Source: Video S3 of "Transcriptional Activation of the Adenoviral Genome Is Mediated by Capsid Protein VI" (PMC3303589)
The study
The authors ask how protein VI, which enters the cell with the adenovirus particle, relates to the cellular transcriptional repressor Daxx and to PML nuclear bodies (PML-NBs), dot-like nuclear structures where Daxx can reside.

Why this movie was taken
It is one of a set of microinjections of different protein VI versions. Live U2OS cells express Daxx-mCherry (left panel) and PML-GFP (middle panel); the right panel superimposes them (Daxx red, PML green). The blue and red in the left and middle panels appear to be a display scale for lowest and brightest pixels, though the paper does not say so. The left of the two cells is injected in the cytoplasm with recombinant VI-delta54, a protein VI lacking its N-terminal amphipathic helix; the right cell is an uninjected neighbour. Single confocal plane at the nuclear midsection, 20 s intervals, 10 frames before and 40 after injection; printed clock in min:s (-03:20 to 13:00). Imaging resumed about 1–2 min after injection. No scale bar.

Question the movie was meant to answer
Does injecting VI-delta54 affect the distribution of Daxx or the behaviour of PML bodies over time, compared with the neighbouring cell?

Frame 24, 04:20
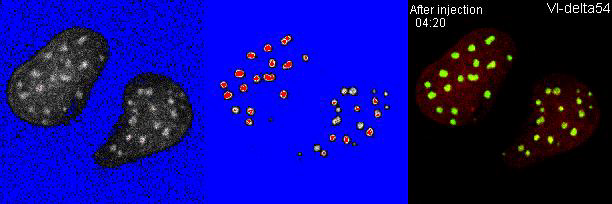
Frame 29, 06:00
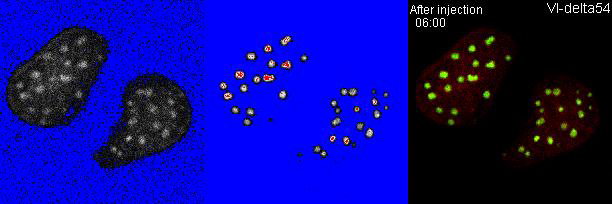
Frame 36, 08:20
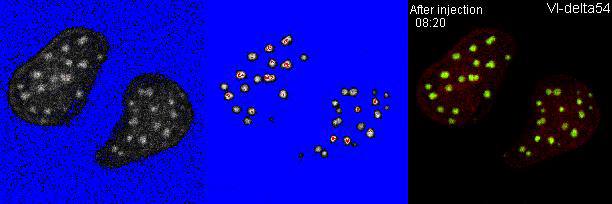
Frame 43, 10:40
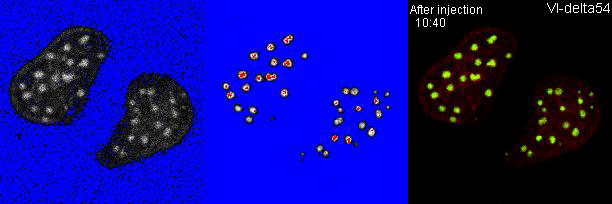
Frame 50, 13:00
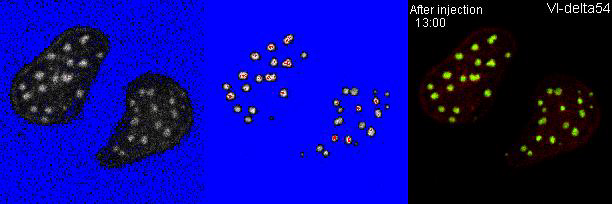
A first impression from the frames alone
Daxx overshoots its original enrichment at PML bodies and then plateaus. Frames: late in the movie Daxx peaks stand out against a nearly empty nucleoplasm in the injected nucleus, while the neighbour keeps its earlier contrast. The notes measure about 2.5 times before injection and 4-4.6 times from 11:00, with the neighbour near 3. Simple recovery should stop at the old partition. Inference: Daxx may have gained affinity for PML-SUMO, PML SUMOylation may have risen, or nucleoplasmic Daxx sites may have been lost. The display cuts off its lowest values, which could inflate ratios as signal falls, but the neighbour limits that explanation.

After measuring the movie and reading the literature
Displaced Daxx returns to PML bodies in excess
In one cell injected with a viral protein fragment, the repressor Daxx left its nuclear dots, returned over about ten minutes, and ended up more strongly concentrated in the dots relative to their surroundings than before injection, while one uninjected neighbour changed little.

Daxx normally exchanges quickly between the nucleoplasm and PML bodies. Here one cell is injected with VI-delta54, and Daxx is largely out of the bodies when imaging resumes. The authors report this loss and the later return and explain it by competition for Daxx. The question is whether Daxx stops at its old balance. In this one cell it does not, but no buffer movie or second VI-delta54 cell exists to show whether that is general or due to the protein.

The body-to-nucleoplasm ratio was 2.5-2.7 before injection, fell to 1.5, passed its old value around frames 28-31 and reached 4.0-4.4, as the first reader wrote. Three measurements weaken that number. The neighbour's ratio also rises as it dims. Raw ratios rise late in the two other injected cells too, where Daxx is leaving. And body Daxx itself does not rise: it ends at a median 0.87 of its starting signal. What changes is the partition: local nucleoplasm falls to 0.56, while the neighbour fades to 0.71 in bodies and 0.66 in nucleoplasm.

The shift nevertheless survives the tests that can be run. Local contrast rises in 16 of 16 matched bodies even when 50 grey levels are added to undo a possible display cut-off, against 2 of 16 in the neighbour. Within single frames, the injected nucleoplasm is brighter than the neighbour's in all of frames 1-33 and dimmer in all of frames 34-50; a shared display curve should not reverse that order. Total Daxx, PML and PML sharpness relative to the neighbour hardly change, which argues against export, more scaffold or better focus. The gain over the neighbour is about 25-50%. It is still rising over frames 36-50, so the plateau is not established.

Figure 7A shows the paler nucleoplasm after VI-delta54 without comment, and a buffer cell that looks unchanged at one time. Figures 6 and S6 contain no delta54 and no time course.

The cause is untested. A competitor that washes out should restore the old balance, not exceed it (inference). Stronger SUMO binding is chemically possible; loss of nucleoplasmic sites fits equally well, since delta54 spreads through the nucleus when transfected; a response to the injection itself remains open. Ten searches found no such rebound. This is a modest lead from one cell; buffer injection, more cells, raw images and photobleaching would decide.

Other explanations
1. Display cut-off as the whole cause (about 10%). For: neighbour's raw ratio also climbs; about +28 flattens it; raw ratios rise in S1/S2 as well. Against: overshoot remains at +28 and +50; rank swap; the noise-mean fit shows no subtracted pedestal here (intercept +6.9, against -17 and -10 in S1 and S2). It inflates the size.
2. Changed focal plane (about 5%). For: several bodies look dim until about 03:40; signal drifts before injection. Against: late PML intensity, area and sharpness match the earlier comparison.
3. Competitor washout (authors' model). Explains loss and return, not a partition beyond the old one.
4. Loss of nuclear Daxx leaving more of the rest bound. For: happens in S1/S2. Against: total relative to neighbour falls only about 4%.
5. More PML in bodies. Against: 1.14 to 1.09.
6. Tighter SUMO binding by Daxx phosphorylation or PML SUMOylation. Plausible from the literature; untested here.

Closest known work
Nearest: PMC3303589 (opened), same movie; displacement and return are reported. Left as new: the partition ends beyond its starting value.
PMC12295420 (opened, passages), review: CK2 phosphorylation raises Daxx SIM2 affinity for SUMO1 about 30-fold; arsenic raises Daxx recruitment to PML bodies. Same direction, different stimulus, no displacement then rebound.
PMC4876461 (opened for Daxx): SUMO5 enlarges PML bodies and interacts with Daxx; no rebound time course.
PMC9431499 (opened for protein VI): cites the source; no rebound in the passages read.
PMC2824845 (abstract only): CBP accumulates gradually in nuclear bodies depending on SUMO sites; different protein.
Ten searches found no Daxx overshoot after displacement; older paywalled work was not reachable.

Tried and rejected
Raw ratios as a size estimate: rejected, they drift with brightness in the neighbour and in S1/S2. Offsets 0-50: change size, not direction. Absolute rise of body Daxx: not found, median 0.87. Nuclear loss, PML gain and focus as full explanations: rejected by totals, PML intensity and sharpness. Loss of a bright central region as the source of the drop: rejected, rim and core both fall. First body tracking: one track lost, two merged; replaced by one-to-one matching. Plateau: not established.

